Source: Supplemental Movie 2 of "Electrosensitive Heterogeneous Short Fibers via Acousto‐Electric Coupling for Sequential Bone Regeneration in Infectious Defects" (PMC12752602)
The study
The authors make short fibres carrying piezoelectric iron-doped barium titanate particles and conductive graphene oxide, which turn ultrasound into electrical signals. They test what different ultrasound intensities do to bacteria and to bone marrow-derived mesenchymal stem cells (BMSCs) isolated from 4-week-old male rats.

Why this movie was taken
It is one of four described together as real-time imaging of calcium ions under different parameters, in BMSCs on a live-cell imaging system. Green is a fluorescent calcium probe, probably Fluo-4 AM (brighter when calcium rises); the probe is not named for the movies. The study compares control (0), 0.5, 1 and 1.5 W/cm² ultrasound (1 MHz, 50% duty cycle). Which condition this file shows is not stated, nor is when ultrasound is applied relative to the recording. Single panel, 61 frames, no printed labels, clock or scale bar; frame interval and scale unknown.

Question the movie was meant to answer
Does the calcium signal in individual BMSCs change over time under this condition, and if so in which cells, how strongly and how often?

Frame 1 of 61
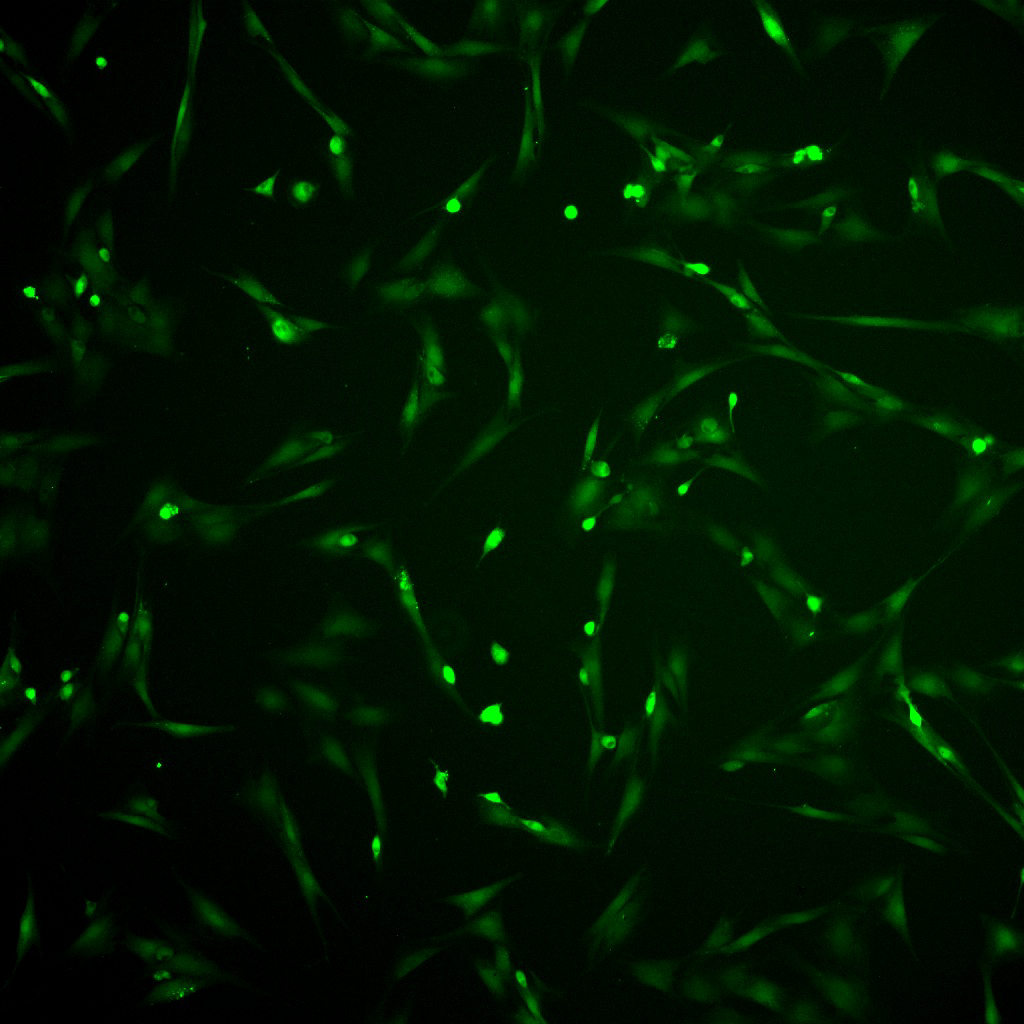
The BMSCs are at an unknown baseline: one frame shows how much calcium probe signal each cell gives, not whether calcium is moving. Spread, spindle-shaped cells, attached sparsely and touching in strands and clusters, give a dim, diffuse signal, as expected if resting cytosolic calcium is low, typically near 100 nM. Pumps hold it there against millimolar calcium outside and a filled endoplasmic reticulum. In other work, mechanical or electrical stimulation can open Piezo1 or voltage-gated calcium channels, and IP3 receptors then release stored calcium, giving spikes or waves that can feed osteogenic signalling. The movie tests whether such transients occur here; whether ultrasound has been applied is not stated.

Scattered among the dim cells are much brighter, compact or rounded ones, several lying on or against spread cells. They may hold high calcium, but a single-wavelength probe is also brighter in thick cells or those that loaded more dye. Some could be stressed or dying BMSCs, or small haematopoietic cells, which often persist in early marrow cultures. The bright granules in a few cells are probably dye trapped in organelles. Only a change within the same cell, without rounding or movement, would point to calcium signalling.

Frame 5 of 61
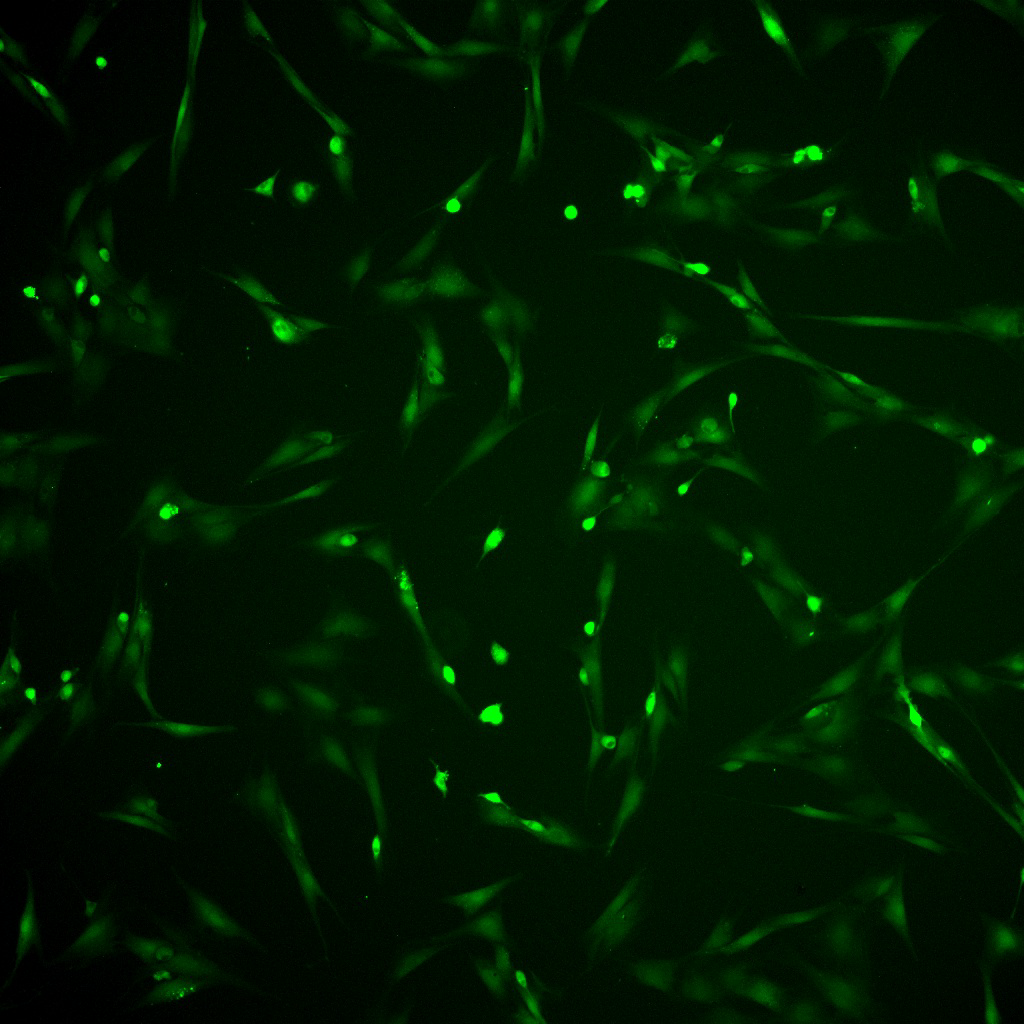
The BMSCs hold their calcium steady over these five frames. No spread cell brightens and recovers, and no wave passes along the strands where cells touch, so influx and store release are probably balanced by the pumps that return calcium to the endoplasmic reticulum and out of the cell. Because the frame interval is unknown, spikes shorter than the gap between frames could have been missed. This quiet stretch also cannot tell an unstimulated culture from one that does not respond to ultrasound.

The compact bright cells keep both their signal and their shape. That argues against their having been caught mid-spike in the first frame, and fits thickness, heavier dye loading or lastingly raised calcium in stressed cells. The brightest look close to saturation, which could hide a further rise, so the dim spread cells are the better place to look for a response.

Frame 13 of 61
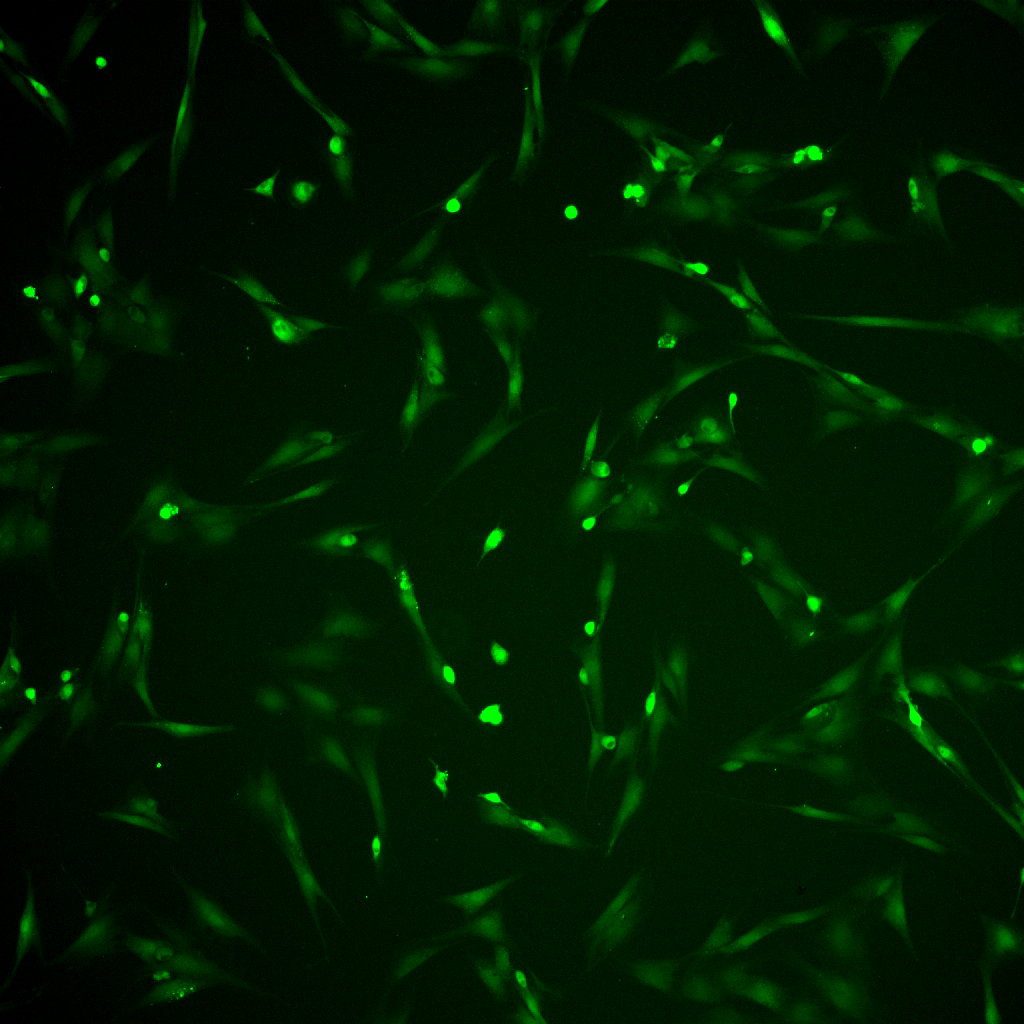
The BMSCs still hold their calcium steady through frame 13. No spread cell flares and recovers, and no rise passes between touching cells in the strands. Any slight lift in the glow is no stronger in cells than in the empty spaces between them, so it more likely reflects the medium or illumination than calcium entry.

The longer quiet stretch makes frequent, large transients lasting several frames unlikely in these cells, though small, rare or very brief ones could still be missed. If ultrasound is already on, it has not opened enough channels or released enough stored calcium to outpace the pumps visibly; if it is off, this is simply baseline.

The compact bright cells neither fade, as a recovering spike would, nor suddenly lose dye, as a cell with a ruptured membrane should. Their spread neighbours also keep their shape, so there is no visible sign of acute injury or contraction so far.

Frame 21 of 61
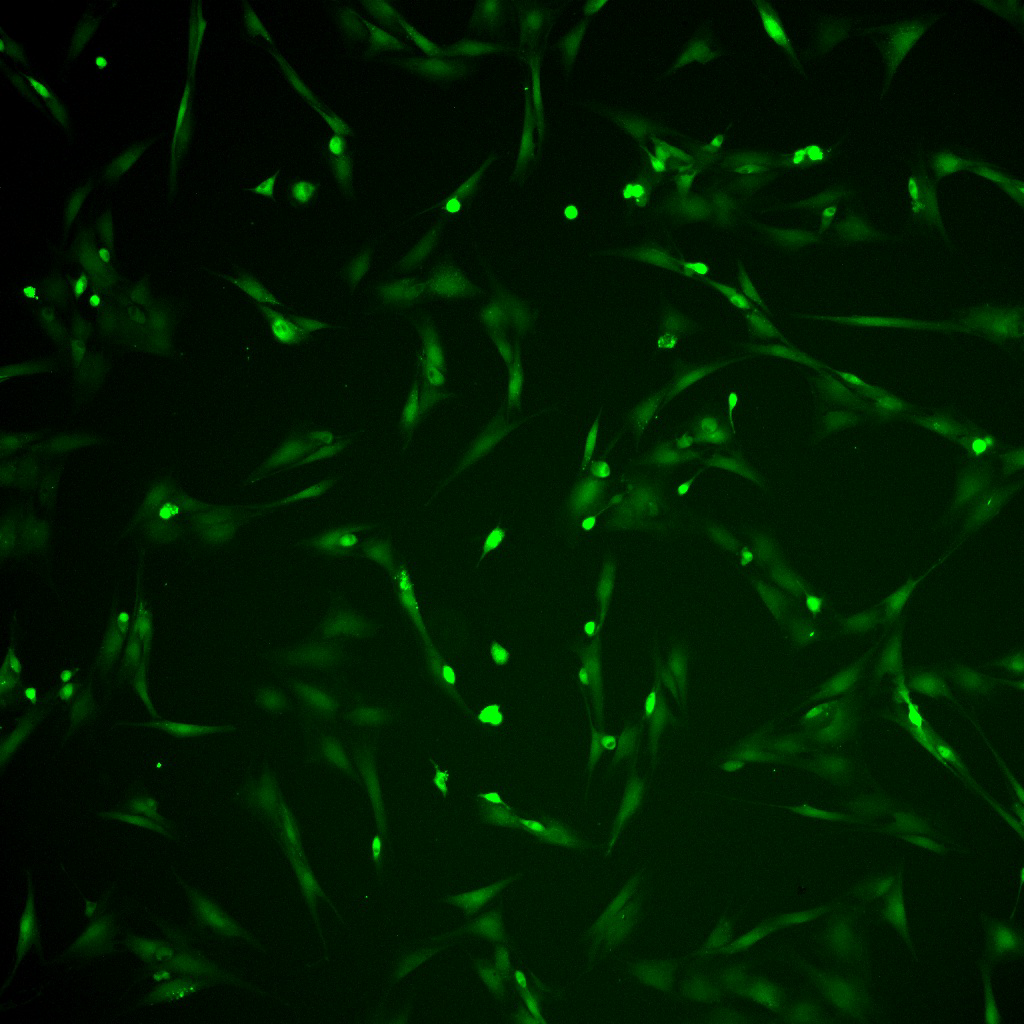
Two BMSCs give small, local calcium transients in this interval, while almost all the others stay steady. At frame 15 the thin process of a spindle cell brightens within one frame, more than doubles over its local surroundings by frame 17 and is fading by frame 21, while the signal in its cell body hardly changes. In the same frame, part of another spindle cell, separated from the first by empty space, jumps by about 15% and then subsides. A fast rise and slower fall fits a brief opening of channels or local store release, which pumps and buffers then clear before it fills the cell; a thin process, with little cytosol and much membrane, needs little calcium to show this. At frame 21 a spot at the edge of a third spread cell is just starting to brighten.

The shared starting frame could be coincidence or a common trigger. The glow of the field also peaks at frame 15, but the spaces and other cells show no such jump, so illumination is a poor explanation. Ultrasound would reach most of the field nearly together, and a strong response should appear in many cells at once; no such shared step appears.

The compact bright cells keep their signal, which further favours a lasting difference in thickness, dye load or resting calcium over a passing spike.

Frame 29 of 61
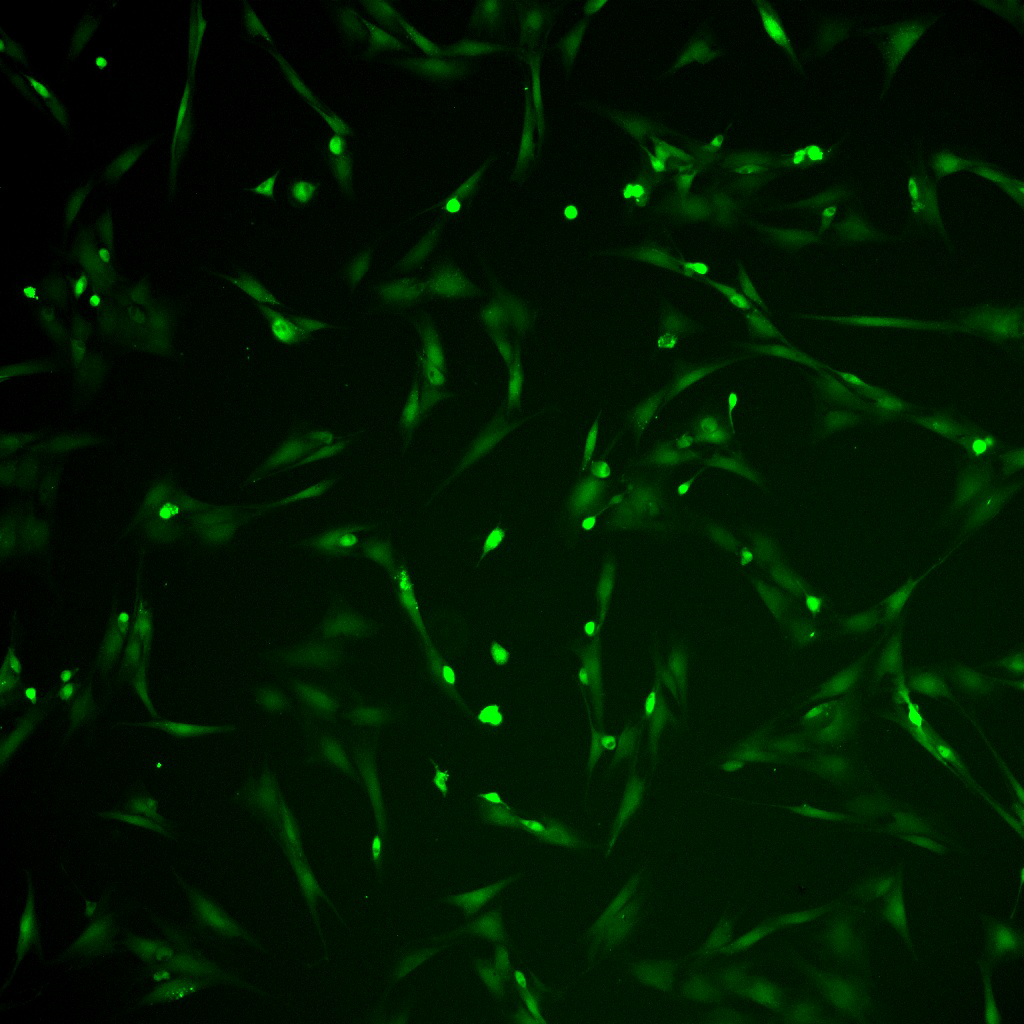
One spread BMSC gives the clearest calcium transient so far. The spot that began to brighten at its edge at frame 21 peaks at frame 23, about three-quarters above its earlier level, while a weaker rise reaches across the cell body; by frame 25 it is back to baseline. The probe thus reports calcium starting at one site, spreading within the cell and being cleared by pumps within a few frames. In other cells, clustered IP3 receptors start signals this way, as local puffs that can recruit a cell-wide rise (PMC7253181); entry through channels at the edge would look similar. Neighbouring cells stay flat, so no visible signal passes on. The spindle process that flared earlier has also returned to its starting level by about frame 25.

Such activity is sparse. In other work, about 81% of human MSCs on glass oscillated without any stimulus (PMC4203723), whereas some adipose MSCs stayed silent for 20 minutes (PMC5397732). These rat cells may be mostly quiet, or 29 frames may cover too little time, which the unknown interval leaves open. A lone spike could be spontaneous or triggered.

The other spread cells hold their signal above the spaces between them without progressive fading, so bleaching or dye leakage is probably too slight to be masking a large rise.

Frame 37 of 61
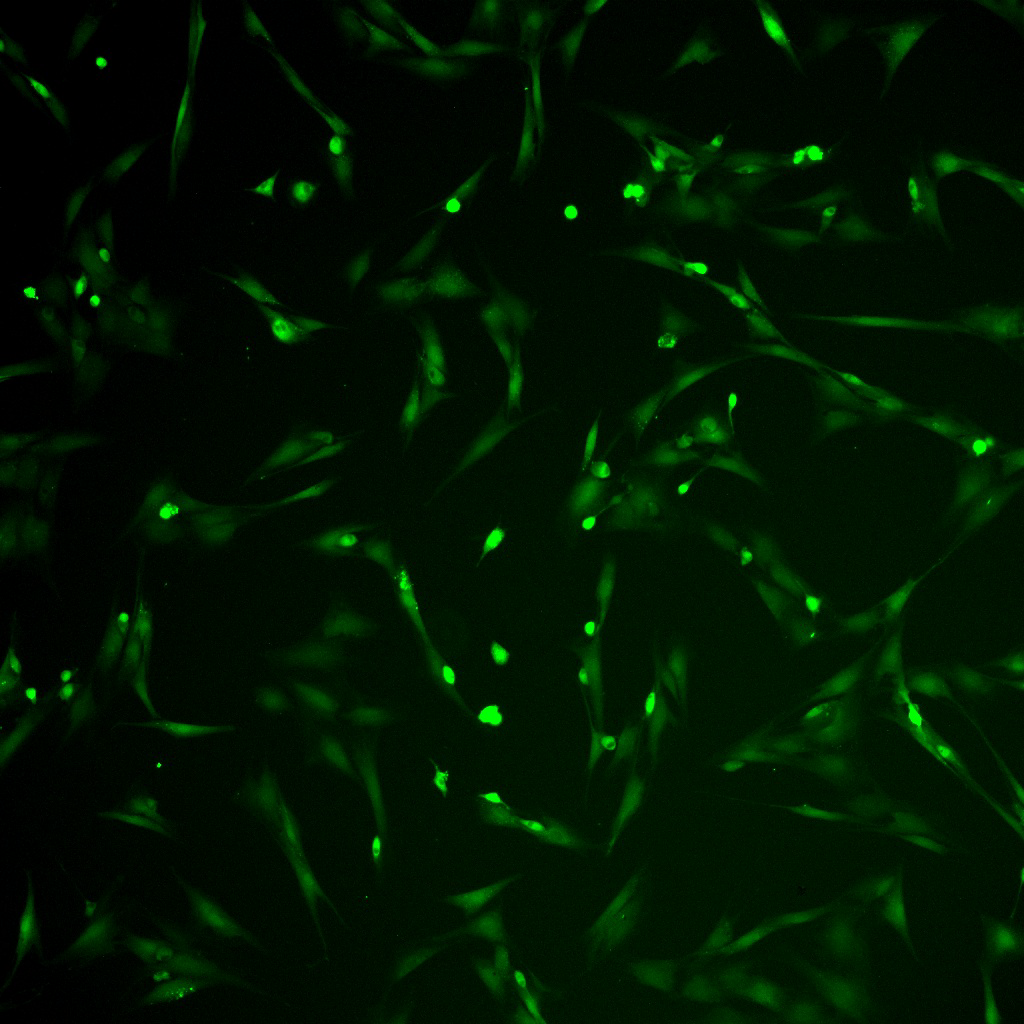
The BMSCs are quiet again through frame 37: no spread cell flares and recovers, and no rise passes to a touching neighbour. The field dims slowly, but the spaces between cells dim at least as much as the cells, so this does not report falling calcium. The cell that spiked around frame 23 stays at its earlier level and does not repeat, so if it oscillates, its period is longer than about 14 frames.

The cells' stillness gives a rough clue to time. Cultured MSCs typically crawl some micrometres to tens of micrometres per hour, yet here no spread process visibly extends or retracts. Only slight movement shows among the compact cells: one isolated, very bright cell has drawn in a pointed spur and crept by less than a tenth of its width. The movie so far therefore probably spans minutes rather than many hours, so the scarcity of slow spontaneous oscillations may simply reflect a short recording.

The isolated rounded cells otherwise stay in place. Strong acoustic streaming might push loosely held cells, so their stillness gives no sign of vigorous fluid motion. It cannot show that ultrasound is off, because these cells may be firmly attached or the ultrasound may be applied outside the imaged frames.

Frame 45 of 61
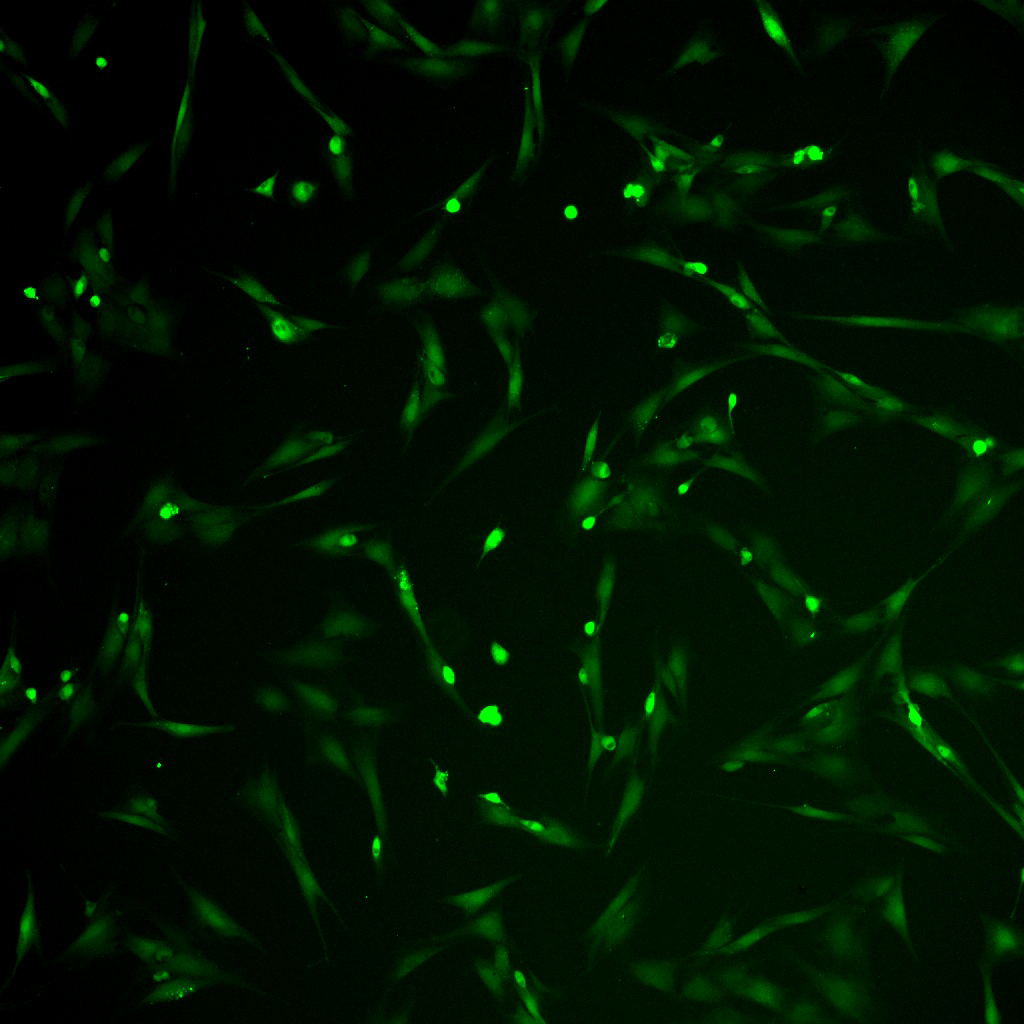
The BMSCs remain quiet through frame 45: no spread cell brightens and recovers, and no rise passes between touching cells. The slow dimming continues and is shared by the empty spaces, so it is not a loss of calcium signal from the cells.

No spread cell has rounded up and turned bright either. The compact bright population therefore probably arose before recording, through culture, handling or dye loading, or perhaps an earlier stimulus, and is not being added to now. Strong ultrasound can tear small pores in the membrane; in other cell types, calcium then floods in and can recover as the membrane reseals, over about 100 s in one HeLa study (PMC9569453), or stay high as the cell fails. The lasting pattern is absent. The earlier flare that began at one cell's edge and recovered could in principle be a resealed pore, but an ordinary local calcium release fits as well, and the movie cannot tell them apart.

A sustained plateau, as when emptied stores keep Orai channels open, also has not developed to a visible degree. The result fits an unstimulated control with occasional spontaneous spikes or a weak response, but cannot separate them.

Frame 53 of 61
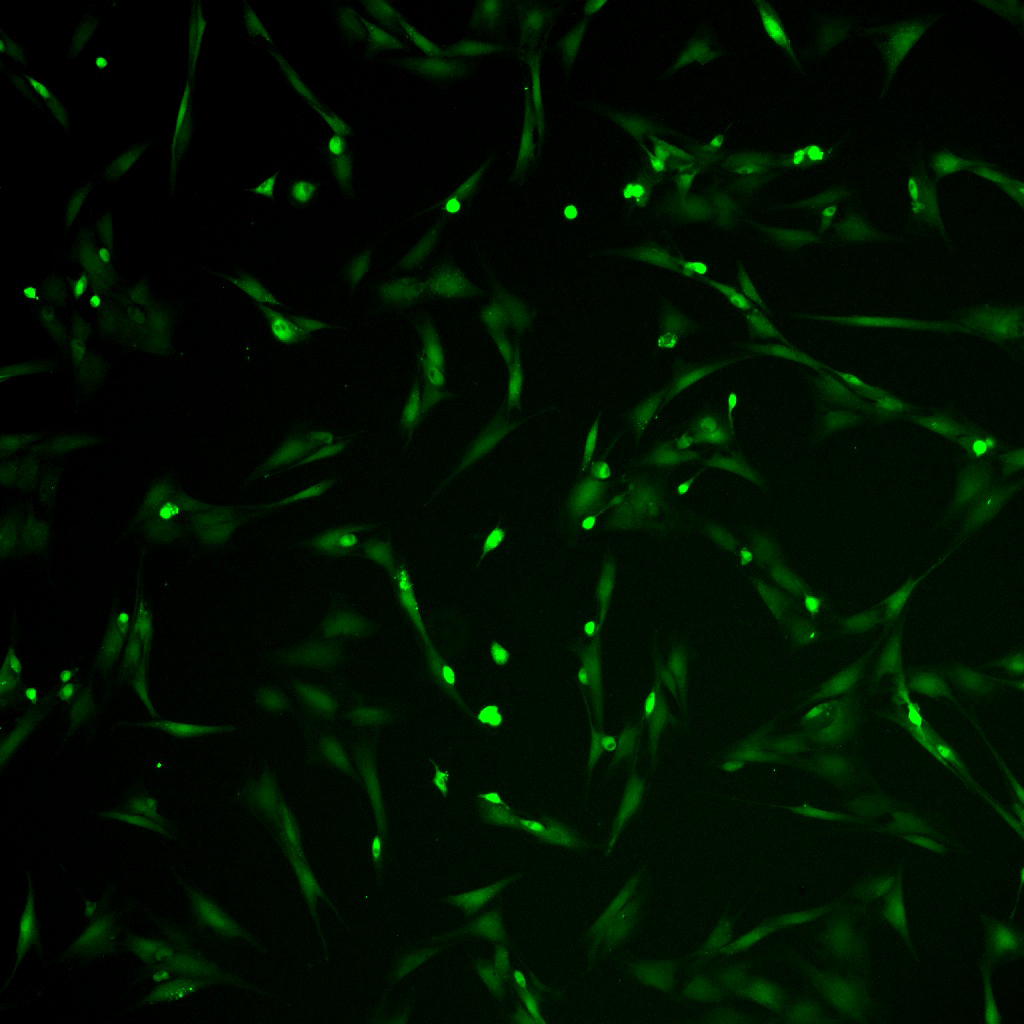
The BMSCs still show no new calcium transient through frame 53: no spread cell brightens and recovers, and touching neighbours in the strands stay as they were. The field continues to dim in cells and spaces alike. A small bright speck slides over one spread cell and on past it; its steady travel marks a drifting particle or fragment, not calcium release.

A steady signal need not mean a resting level, which the earlier notes did not stress enough. If ultrasound had been applied before recording, a steady influx balanced by pumps could hold calcium raised from the first frame and look just as steady. Only a pre-stimulus recording or the matched control, imaged with the same settings, could separate these.

The flares seen between frames 15 and 25 show that at least a few cells can report a rise. Whether the silent majority can is untested, because there is no known trigger such as ATP or an ionophore. Calcium entry confined to small zones beneath the membrane could also be buffered before it lifts the whole-cell signal. The result therefore argues against large transients across most cells, not against all calcium signalling.

